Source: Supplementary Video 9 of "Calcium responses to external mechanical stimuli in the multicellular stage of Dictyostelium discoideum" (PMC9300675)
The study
The authors use genetically encoded fluorescent sensors to film cytosolic calcium in the social amoeba Dictyostelium as starved cells aggregate, form mounds and become migrating multicellular bodies (slugs), and ask how calcium signalling changes with stage and what controls it.

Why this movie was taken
It is part of the basic description of calcium in the slug stage. One migrating slug expresses the FRET calcium sensor YC-Nano15; no deliberate stimulus or drug is described, and the strain is probably wild type, though the legend does not say so. Single panel: confocal ratio image in pseudocolour, from dark blue (low, 1.3) through green and yellow to white (high, 6.9). The movie legend calls the ratio CFP/YFP, but the figure legend and methods say YFP/CFP, so a higher value should mean more calcium. Frames are 10 s apart; the printed clock (min:s) runs from 00:00 to 20:00. Scale bar 50 µm.

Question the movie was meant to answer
Does cytosolic calcium change within a migrating slug over time, and if so where and when, and how does the slug move meanwhile?

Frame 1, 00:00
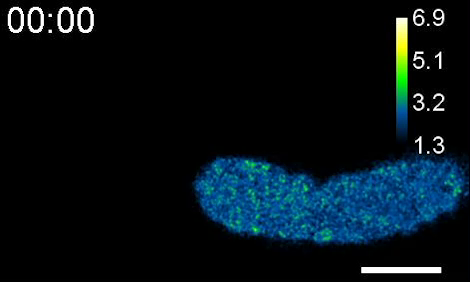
The slug is a community of starved amoebae that have aggregated and now crawl as one body inside a thin sheath of cellulose and protein. In slugs generally, prestalk cells occupy the front, with the tip acting as organiser, and prespore cells fill most of the rear. What coordinates their forward movement is debated: cAMP waves running back from the tip have been recorded in slugs (PMC6478855), whereas another study saw cAMP oscillations vanish once slugs migrate (PMC6345914). Calcium can enter the cytosol from outside or from internal stores, and pumps then clear it. YC-Nano15 reports this inside the cells: calcium binding brings its CFP and YFP closer, FRET rises, and so does YFP/CFP. Its high affinity suits small rises above rest. The question is whether the cells signal spontaneously, alone or as a coordinated tissue, while the slug migrates.

At this moment the slug appears to be at rest in calcium terms. Most of the body, at least 175 µm long and 50 µm wide with its far end at the edge of the field, sits low on the scale, near 2.5–3, with no front or band of high calcium. The scattered higher specks are mostly smaller than a cell, so may be ratio noise, but one roughly 10 µm patch on the lower flank could be a single cell or two with raised calcium. A single frame cannot show the direction of travel; the slug's blunt end facing the open ground is probably its front.

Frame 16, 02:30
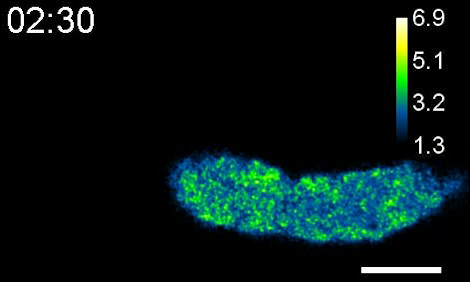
The slug's cells fire together in two steps, front first and rear after. The body stays near rest until 01:50, apart from small patches. Between 01:50 and 02:00 nearly the whole front lobe, about 70 µm, rises from a mean near 2.65 toward 3.5, with single spots above 4.5, while everything behind the waist stays low. The strongest firing shifts from just behind the tip at 02:00 toward the waist at 02:10. The rear then rises almost together about 20 s later, to a mean near 3.0 at 02:30, as the front falls.

Each half fires too fast for this sampling to follow: the lobe needs at least 6-7 µm/s if the signal spreads from the tip. In other slugs cAMP waves run at about 200 µm/min, or 3.3 µm/s (PMC6478855), so simple cAMP relay alone fits the front poorly, although a relay could explain the delay to the rear. The front's larger rise agrees with stronger calcium responses reported in prestalk cells (PMC11274586), but cell types are not shown. Pumps and cell buffers probably produce the fall.

The front leads, advancing about 16 µm at 8 µm/min before the wave, then stops when the lobe fires and has not moved again by 02:30. The cells' shared calcium rise thus coincides with a pause in crawling; which causes which is not shown.

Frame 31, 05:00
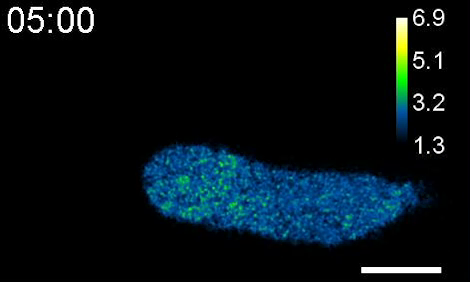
The slug's cells clear the wave's calcium and the front starts crawling again. By 03:00 most of the front has fallen, but cells along the rear flank are still raised, as expected if the rear fired last. By 03:20 that patch has mostly faded too, so recovery takes about a minute, probably through pumps moving calcium out of the cytosol or into stores.

Recovery is not quite uniform. The front lobe stays slightly above the rear, and at 03:50 a cluster of cells, about 20 µm across, rises on its lower flank to a local mean near 3.4, strongest at 04:00-04:10, and subsides by 04:40 without spreading through the body. Front cells may be more excitable or slower to recover; prestalk identity could explain this, but no cell-type marker is shown.

The tip stands still until about 03:10 while the rear keeps creeping forward by some 6 µm, so the body shortens and the waist begins to smooth out. The tip then accelerates, passing 9-10 µm/min by 04:30 and covering about 16 µm in all, faster than before the wave. The cells therefore crawl well once calcium is low again. The calcium rise, or whatever triggered it, may have halted the front and then released it; one wave cannot show that.

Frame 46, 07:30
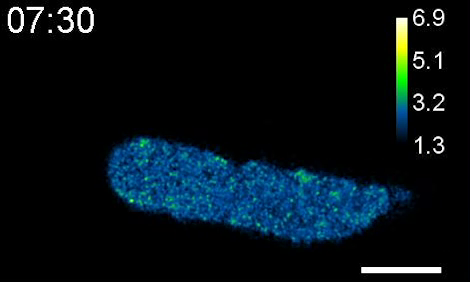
The slug stays between waves: the residual calcium in its front third fades, and by 07:30 front and rear sit at nearly the same resting level, around 2.5-3. Front cells therefore recovered late from the wave or kept firing weakly after it, rather than holding a permanently higher baseline.

Single cells or small groups still signal alone. A patch about 10 µm across rises on the flank near the tip at 06:40, to a local mean near 3.2, and is largely gone by 07:00. Another appears on the upper rear flank at 06:50 and is still there at 07:30. Neither recruits the body, so the cells may be temporarily refractory, or such local rises may be too weak to start a relay.

Meanwhile the front advances about 23 µm, an average of 9 µm/min. It keeps up the fast crawling that followed the pause, near 10 µm/min until about 06:10, then eases to roughly 7 µm/min by 07:30 as the last front calcium fades. Fast crawling thus does not need a concurrent wave, but it could be a slowly decaying after-effect of the earlier one. The tail follows, leaving a faint sensor-bearing wisp, probably a few straggling or shed cells.

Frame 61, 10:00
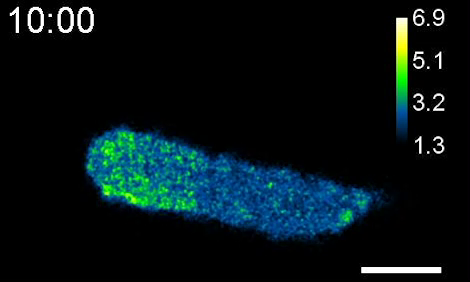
The slug's front cells fire a second wave, about 8 min after the first. At 09:50 the whole body is still near rest, with only brief specks. By 10:00 roughly the front 70 µm has risen, to a mean near 3.0 with many spots at 4-5, most strongly along the lower flank, while the tissue behind remains near 2.5. If the rise began near the tip, it crossed that distance in 10 s or less, at least 7 µm/s, so the front lobe again fires almost as one unit. This repeat, ending near the same distance from the tip, favours an excitable front that responds as a block, either through fast coupling or a shared trigger. Spread into the rear is not yet visible. Two waves do not establish a rhythm.

A patch about 8 µm across near the tail has also risen, well beyond the wave's edge, so it is probably independent local firing.

The front advances about 14 µm, or 5.7 µm/min, nearly all before the wave. It has slowed steadily from the 9-10 µm/min that followed the first wave's pause, as expected if that wave left a temporary boost; a spontaneous change in speed could look the same.

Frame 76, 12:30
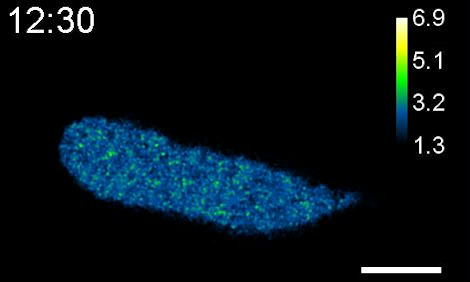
The slug's second wave reaches the rear weakly, and the cells are back near rest by about 12:00. The front lobe peaks at 10:10. At 10:20 the extreme tip is already falling while the cells just behind it remain high, so recovery also starts at the tip. The rear rises from 10:10 and peaks near 10:40, about 30 s after the front, but only to a mean near 2.8-2.9 against 3.0 in the first wave, with small clusters along the upper flank and tail. Fewer rear cells probably responded, or each responded less. A few front-flank cells stay raised or fire again at 10:50-11:40, as after the first wave.

The tip again stands still as its cells fire, from 10:00 to about 11:00, while the rear creeps about 7 µm closer and the back of the front lobe broadens by about a tenth. It then covers about 16 µm by 12:30, reaching 11-12 µm/min, its fastest crawling so far; the tail follows and tapers. The first wave was followed by the same order, pause then acceleration, so the link between calcium and movement is now stronger. Calcium could briefly change contraction or adhesion in front cells, or a shared trigger such as cAMP or contact could alter both; the movie cannot separate them.

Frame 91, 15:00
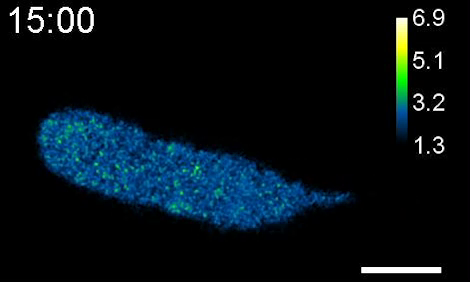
The slug is between waves again, and its cells fire only locally while it crawls. A small group in the middle of the front lobe, raised at 12:30-13:00, is quiet by 13:20. Cells near the tip then become more active and peak around 14:10 as a band about 30 µm long, with a local mean near 3.2-3.3; by 15:00 this has mostly subsided. The rest of the front and the rear stay near 2.5-3, so firing near the tip alone does not guarantee a body-wide wave. Too few cells may fire together, or their neighbours may still be refractory about 4 min after the second wave. A separate patch, about 10 µm across, appears on the mid-body's lower flank by 14:40 and persists at 15:00.

The front advances about 14 µm, near 6 µm/min, so the faster crawling after the second wave was not sustained, as after the first. The tip-band firing brings no full stop of the front, unlike the two waves. The extreme tail barely follows and draws into a strand about 30 µm long, probably lagging rear cells that may be shed, as earlier stragglers seemed to be.

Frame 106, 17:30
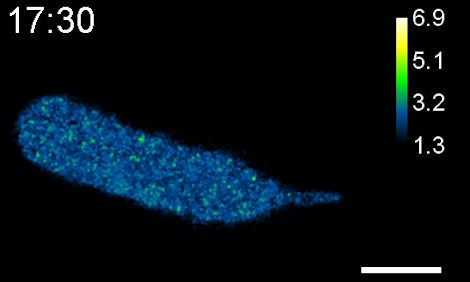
The slug remains between waves, with local groups of cells signalling while most of the body stays near 2.5-3. Near the tip, small groups rise to a local mean near 3.1 at 15:20 and 15:50, then at the extreme edge at 16:20, and this activity is weak by 17:30. None recruits the tissue behind, although 7.5 min have passed since the second wave. Refractoriness alone is therefore a less convincing explanation; too few cells may be firing together to start a relay.

The lower mid-flank patch stays modestly raised, with small fluctuations, from 15:00 to about 17:00, and moves forward with the body. The same cells are thus probably holding calcium up or firing repeatedly, outlasting the roughly one-minute wave response.

The front advances about 13 µm, or 5.2 µm/min, so crawling continues steadily without a wave and without a pause. The tail strand stretches to about 35 µm, but its end now follows by some 7 µm: these lagging cells remain attached, so shedding, which I suggested earlier, is not yet supported.

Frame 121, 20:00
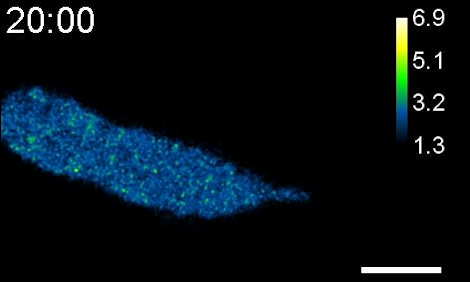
The slug ends the movie still between waves, crawling with most cells near 2.5-3 and only small groups signalling. On the lower flank behind the front lobe, a group about 13 µm across is faintly raised at 18:00, peaks at 18:20 with a local mean near 3.2 and fades by 18:40; cells at about the same place rise again at 19:00 and 19:30. Another group, on the lobe's upper flank, appears at 19:20 and is more diffuse at 20:00. Neither recruits the body. Ten minutes have passed since the second wave, longer than the 8 min between the two, so a fixed 8-min pacemaker is unlikely. Waves probably need enough front cells firing together, though this is not tested here.

The front advances about 9 µm by 19:10, near 5.4 µm/min, before the extreme tip leaves the field, so late firing there would be missed. It shows neither the pause nor the acceleration that came with each wave. The tail end follows by about 19 µm and its strand shortens to about 28 µm: these lagging cells are catching up rather than being shed. Migration thus continues without frequent body-wide calcium waves.

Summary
The slug is a crawling community of cells whose calcium rests low and occasionally rises in a coordinated wave. The cells were near rest at first (ratio about 2.5-3). The front lobe, about 70 µm long, then fired almost as one unit between 01:50 and 02:00, to a mean near 3.5; the rear followed about 20 s later, to about 3.0 at 02:30, and most cells had recovered by 03:20. Calcium entry or store release probably drives the rise, and pumps probably the recovery. A second wave filled the front by 10:00, peaked more weakly in the rear near 10:40 and had gone by about 12:00. The front stood still during each wave (about 02:00-03:10 and 10:00-11:00), then crawled at 9-12 µm/min before easing to 5-6. Between waves, small groups fired locally, including a band near the tip at 14:10, without recruiting the body. No third wave was seen by 20:00. The front advanced about 100 µm in the first 15 min, averaging 6-7 µm/min, and the rear followed, drawing out a thin tail strand that later shortened.

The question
The movie answers partly. Calcium clearly changes within the migrating slug without any described stimulus: body-scale waves begin in the front (02:00-02:30 and 10:00-10:40), and local firing occurs in front, flank and tail. The frame at 10:00 shows a raised front and a mostly resting rear; those at 05:00, 15:00 and 20:00 show the slug displaced and mostly quiet. The slug therefore crawls for minutes without a wave and stops at its front during one, though this does not show that calcium is dispensable or that it stops the cells. One slug and two waves cannot establish a rhythm, and sampling every 10 s hides the origin and speed. The trigger, calcium source and cell types remain untested.

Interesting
First, both waves coincided with a complete halt of the tip for about a minute, while the rear crept 6-7 µm closer, and both were followed by faster crawling. No such halt occurred between waves. The coincidence is clear; cause is not. Calcium could briefly change contraction or adhesion, or a shared trigger could alter both. In other slugs, crawling also speeds up after calcium firing evoked by mechanical stimulation (PMC11274586), and in another slug of this study a tip burst appears as the tip's outline changes and its advance stops, so contact is a possible trigger. Filming transmitted light beside calcium, then blocking the rise (loss of iplA plus EGTA abolishes the mechanical response, PMC11274586), would test this.

Second, the front fired within 10 s as a block, at least 6-7 µm/s, with a delay at its rear edge. That is faster than cAMP waves measured in slugs, about 3.3 µm/s (PMC6478855), and cAMP oscillations may be absent in migrating slugs (PMC6345914). A fast coupling signal or a common stimulus may drive the front. The block may be the prestalk zone, which is a guess; prestalk and prespore markers and faster imaging would tell.

Third, local firing often fails to spread, even from the band near the tip at 14:10, and a mid-flank group stayed raised for about 2 min (15:00-17:00). Relay may need enough excitable cells firing together. The failure is clear; the threshold is a guess. Light-uncaging cAMP over areas of different size, at different times after a wave, would separate threshold from refractoriness, with a calcium-insensitive control sensor to exclude ratio noise.

